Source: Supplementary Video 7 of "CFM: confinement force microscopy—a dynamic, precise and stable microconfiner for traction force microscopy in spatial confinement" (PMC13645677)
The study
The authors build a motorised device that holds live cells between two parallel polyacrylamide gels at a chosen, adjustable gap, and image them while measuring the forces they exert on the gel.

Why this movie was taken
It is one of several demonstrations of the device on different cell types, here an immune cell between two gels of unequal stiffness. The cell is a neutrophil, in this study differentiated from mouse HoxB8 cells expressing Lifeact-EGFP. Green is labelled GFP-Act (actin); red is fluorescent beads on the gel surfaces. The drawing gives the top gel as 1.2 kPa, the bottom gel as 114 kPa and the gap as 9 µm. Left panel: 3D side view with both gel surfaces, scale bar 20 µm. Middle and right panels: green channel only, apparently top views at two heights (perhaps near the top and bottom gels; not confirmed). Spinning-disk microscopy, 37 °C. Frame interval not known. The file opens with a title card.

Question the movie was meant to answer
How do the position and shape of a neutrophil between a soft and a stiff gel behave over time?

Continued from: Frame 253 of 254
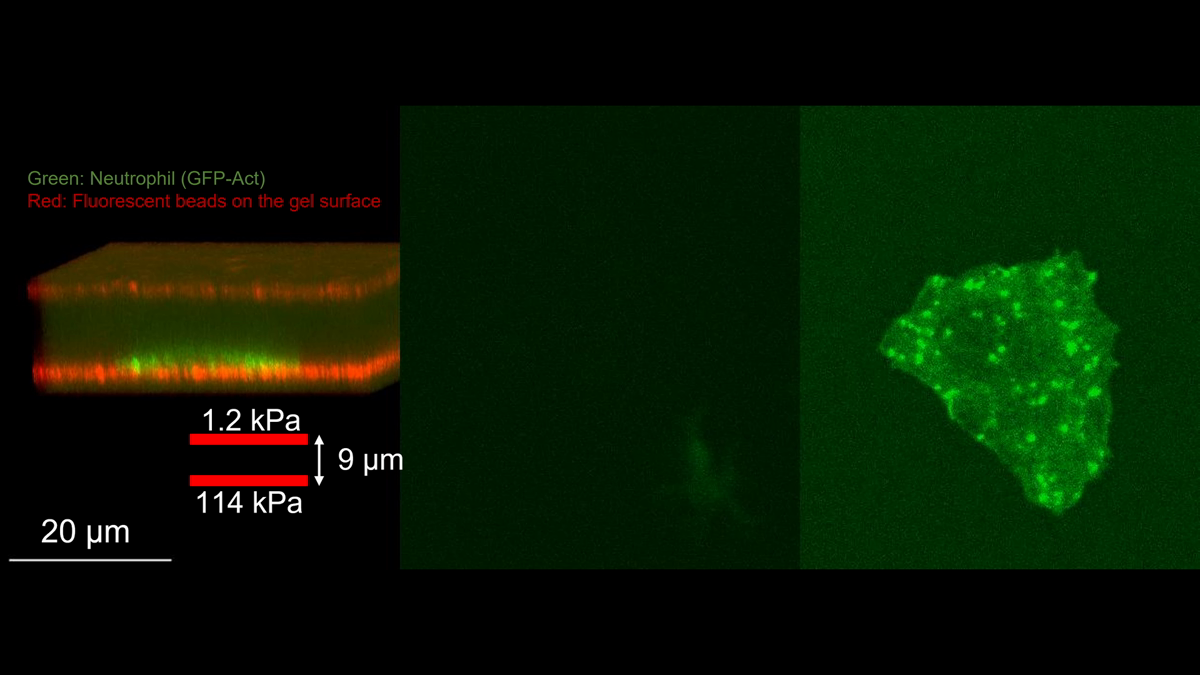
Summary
The neutrophil moves across the gap by keeping an actin footing on one surface while it probes for another, then remodels its actin cortex after transfer. Times are frame numbers because the interval is unknown; the side view runs two time points behind the planes until about frame 155 and one behind afterwards. At frame 50 the cell sits on the soft gel with a spiky, actin-rich footprint, and its smooth end hangs into the gap short of the stiff gel. Around frames 61–64 the tip nears or briefly touches the stiff side, then backs off. At frame 81 a dense Lifeact patch appears beneath the smooth end and more than triples in area by 88, while the soft-gel lobes remain. By 112 most visible actin lies on the stiff gel. The stiff footprint grows from about 93 µm² (88) to 310 (136) and levels off near 440 (225–253), while the soft footprint shrinks from about 330 to below 50. A dominant lobe advances (136–167) and merges back (201); short-lived protrusions then shift among corners and flanks until 253 without the cell crawling away. Arp2/3-driven polymerisation probably builds these fronts, and myosin may have helped withdraw the body, but neither is labelled.

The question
Largely answered for position and shape, not for cause. The neutrophil's main body moves from the soft to the stiff gel and stays there: it hangs from the soft side until about 78, lands at 81, spans the gap while it spreads, has mostly transferred by 112, and remains low on the stiff gel to 253. Its shape changes from a tapered column with a spiky footprint to a broad, flattened, roughly triangular cell with shifting edges. Both planes match the two surfaces in the side view, so their assignment is secure; a soft-gel remnant is unexplained. Whether stiffness caused the move is not answered by one cell moving once. The paper's companion recording (Supplementary Video 6) swaps the gels, and there a neutrophil moves up from a 1.2 kPa bottom to a 114 kPa top within about 7 min while lateral stress on the soft gel fades, so gravity alone cannot explain both. In other work, confined neutrophils on stiffness gradients migrate toward the stiff end (PMC11643633). Chance, selection of examples and ligand differences remain possible.

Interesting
First, the stiff-side footprint is filled with bright actin foci from soon after landing (88–253), whereas the spiky soft-gel footprint shows mainly ribs and occasional puncta. They could be podosome-like adhesions or WASP-generated foci such as T cells build (PMC4355629). The foci turn over quickly: about a third have a counterpart at the next time point. The contrast between gels is by eye, and the soft plane is much dimmer, so focus and brightness may contribute. Test: image vinculin and WASP with actin on matched soft and stiff gels, and inhibit Arp2/3.

Second, the cell spreads but never settles on one front (136–253); from 151 to the end its centre shifts by no more than a micrometre or two. Strong adhesion, or the lack of a chemoattractant gradient, could prevent stable polarity. I am confident of the behaviour, not the reason. Test: vary ligand density, add a gradient, and follow Rac and myosin reporters.

Third, a thin-armed actin remnant persists at the soft gel (136–253), about half of it lying above the spread cell. It descends from a footprint that was continuous with the body at frame 50, so a trailing part or shed membrane is more likely than another cell, but the side view does not cut through it and cannot show a bridge. Stiff-side Lifeact falls by only about 15% after 136, so bleaching does not explain its fading. Test: label membrane and nuclei and take full-depth stacks.

